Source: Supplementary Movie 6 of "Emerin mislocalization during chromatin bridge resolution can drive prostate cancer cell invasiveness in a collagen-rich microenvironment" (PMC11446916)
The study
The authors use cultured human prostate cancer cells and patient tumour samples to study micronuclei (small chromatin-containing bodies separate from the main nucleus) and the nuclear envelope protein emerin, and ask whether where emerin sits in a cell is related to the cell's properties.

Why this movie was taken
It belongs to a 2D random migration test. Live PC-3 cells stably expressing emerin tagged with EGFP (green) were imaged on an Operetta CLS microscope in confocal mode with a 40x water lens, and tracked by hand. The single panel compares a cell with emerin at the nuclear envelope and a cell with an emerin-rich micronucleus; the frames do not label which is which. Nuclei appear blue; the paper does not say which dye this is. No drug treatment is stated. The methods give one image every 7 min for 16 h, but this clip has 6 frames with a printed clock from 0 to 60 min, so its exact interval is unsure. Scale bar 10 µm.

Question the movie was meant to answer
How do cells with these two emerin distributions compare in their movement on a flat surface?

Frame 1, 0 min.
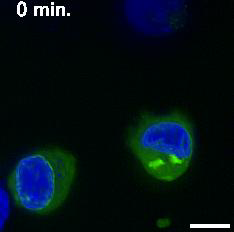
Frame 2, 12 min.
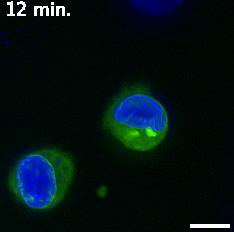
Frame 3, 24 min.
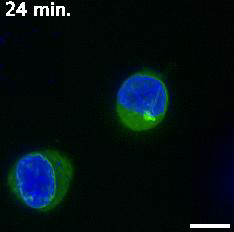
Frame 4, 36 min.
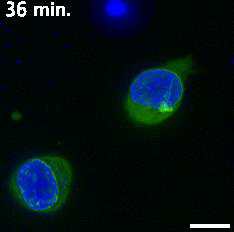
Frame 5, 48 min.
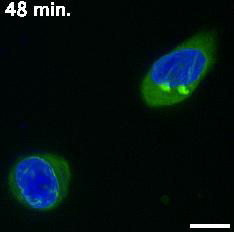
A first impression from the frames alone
The nuclear long axis swings round while its landmarks stay fixed: the nucleus reshapes instead of rotating. Seen: the brighter emerin patch keeps almost the same offset from the nuclear centre in all six frames (about 5-6 µm, on the same side), and the main emerin line beside it keeps a similar steep orientation. Over the same hour the nucleus goes from a D shape, through a rounder form, to an ellipse whose long axis points along the new travel direction, and the path turns by roughly 75°. Inference: the long axis turns because the nucleus is remoulded like a deformable drop, without the envelope turning as a rigid body. An anchor such as the centrosome or a stable cytoskeletal cable may hold envelope orientation while the cell repolarises around it. The notes give the fixed patch bearing; the decoupling of shape axis from envelope landmarks is the added point. From other work, nuclei often rotate during polarisation, so a pinned nucleus would be informative.

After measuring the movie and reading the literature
Turning nucleus rotates while an emerin patch stays
In one crawling prostate cancer cell the nucleus changes shape and also appears to turn, judging by its internal texture, while a bright emerin patch beside it keeps its place, so the idea of a nucleus pinned while it reshapes is not supported.

The claim is that a crawling PC-3 cell's nucleus changes its long axis by remodelling while its envelope stays pinned. This rests on one cell and six frames. Three tests that would settle the wider story cannot be run: z-stacks for tilt, a centrosome or cytoskeleton label for an anchor, and other patch-bearing cells.

Part of the observation is right. The long axis is steady over frames 1-3, then swings about 40° counter-clockwise as the nucleus goes from a D shape through a rounder form to an ellipse. The brighter patch stays 5.4-5.9 µm from the nuclear centre at -64 to -79°, while travel direction changes 81° net.

The other landmarks do not stay fixed after frame 3. The emerin line steepens from 62° to 76-81°, though from frame 1 its net change is small and it is lost in frame 2. To separate rotation from strain I used affine maps that match the two outlines equally and differ only in rotation. Both channels give 8-12° for frames 3 to 4, and 16-24° for 4 to 6, where the axis turns 21°. Known synthetic rotations, including zero, are recovered within about 3°. A split test was then added: all 16 half-nucleus fits turn the same way, the result survives removing the line, and no bootstrap resample reaches 5° or less. The direct 3 to 6 comparison is weaker: blue halves disagree and green without the line gives 7°. So rotation is well supported, its exact size is not. The stationary neighbour, without patches, turns 26° with its texture, so turning is not special to this cell.

The patch is the exception. Riding with the nucleus it would be at -54 to -33°; it is at -71°. Its bearing is therefore a poor gauge of envelope orientation. It meets the first reader's own refuter, landmarks rotating while patches slide. Whether it is held, slides or re-forms is untested, and its identity is assumed: two patches are seen in three frames, one in the other three.

Tilt may contribute: area grows about 25% and the flat face fills in.

The source paper uses these frames for speed and distance, with a 20 µm bar in Fig. 4f and 10 µm in the caption. Nuclear shape following cell shape is known (PMC8730821); nuclear axis and Golgi decoupling is reported in fibroblasts (PMC6373915). What remains is a single-cell hint that a patch does not follow its rotating nucleus.

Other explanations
1) Pure reshaping with a pinned envelope (first reader): about 7%. For: stable patch bearing, and pure strain predicts the patch at -85° (from frame 3) or -71° (from frame 4), near the seen -71°; little net line change from frame 1 to 6. Against: both textures turn in 3->4 and 4->6, with 0 of 60 resamples at or below 5° in each of four tests. 2) 3D tilt, roll or change of focal plane: about 20% as main cause; may coexist. For: area grows about 25%, flat face fills in, 3->6 halves disagree. Against: 3->4 and 4->6 halves agree in sign and roughly in size, which simple tilt would not readily give. Not settled without z-stacks. 3) Patch replaced or merged, not one persistent patch: about 30%. For: one patch in 3 of 6 frames, two in the other 3. Against: similar area (61-73 px) and distance. 4) Whole-image rotation: <3%. The two nuclei turn by different steps, 0, -4, 19, 18, 3° and 7, -1, 9, 5, 5°.

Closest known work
Nearest opened: PMC8730821, perspective on viscous shaping: nuclear shape follows moving cell boundaries, with excess lamina area. Same: nucleus reshapes with the cell. Differs: passages read do not separate rotation from strain. PMC6373915 (opened): nuclear major axis and Golgi-nucleus direction respond differently in polarising fibroblasts; nearest example of axis and cytoplasmic landmark decoupling, but ellipse axis only, on wrinkled substrates. PMC7195445 (opened): emerin and front-rear nuclear polarity, fixed-cell maps; no rotation tracking in passages read. PMC9376816 (abstract only): nucleus deforms like a drop around obstacles. Nuclear rotation in cultured cells is established knowledge; my searches returned no primary paper on it. None on micronucleus position during rotation was found. Left as new: at most one cell in which a patch does not follow its rotating nucleus.

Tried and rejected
Simple rotate-and-shift correlation gave unstable early green results (-12, then +32°) and could be biased by outline; replaced by outline-matched registration with synthetic and unrelated-nucleus controls and a split-half, line-excluded, bootstrap test. Green 1->2 and 2->3 not used: weak or inconsistent peaks (-4 to 29°). The 3->6 blue fit is not relied on after a check: halves -25 to 36°. Tracing the line through frame 2 failed. Rotation in the other movies was not measured.

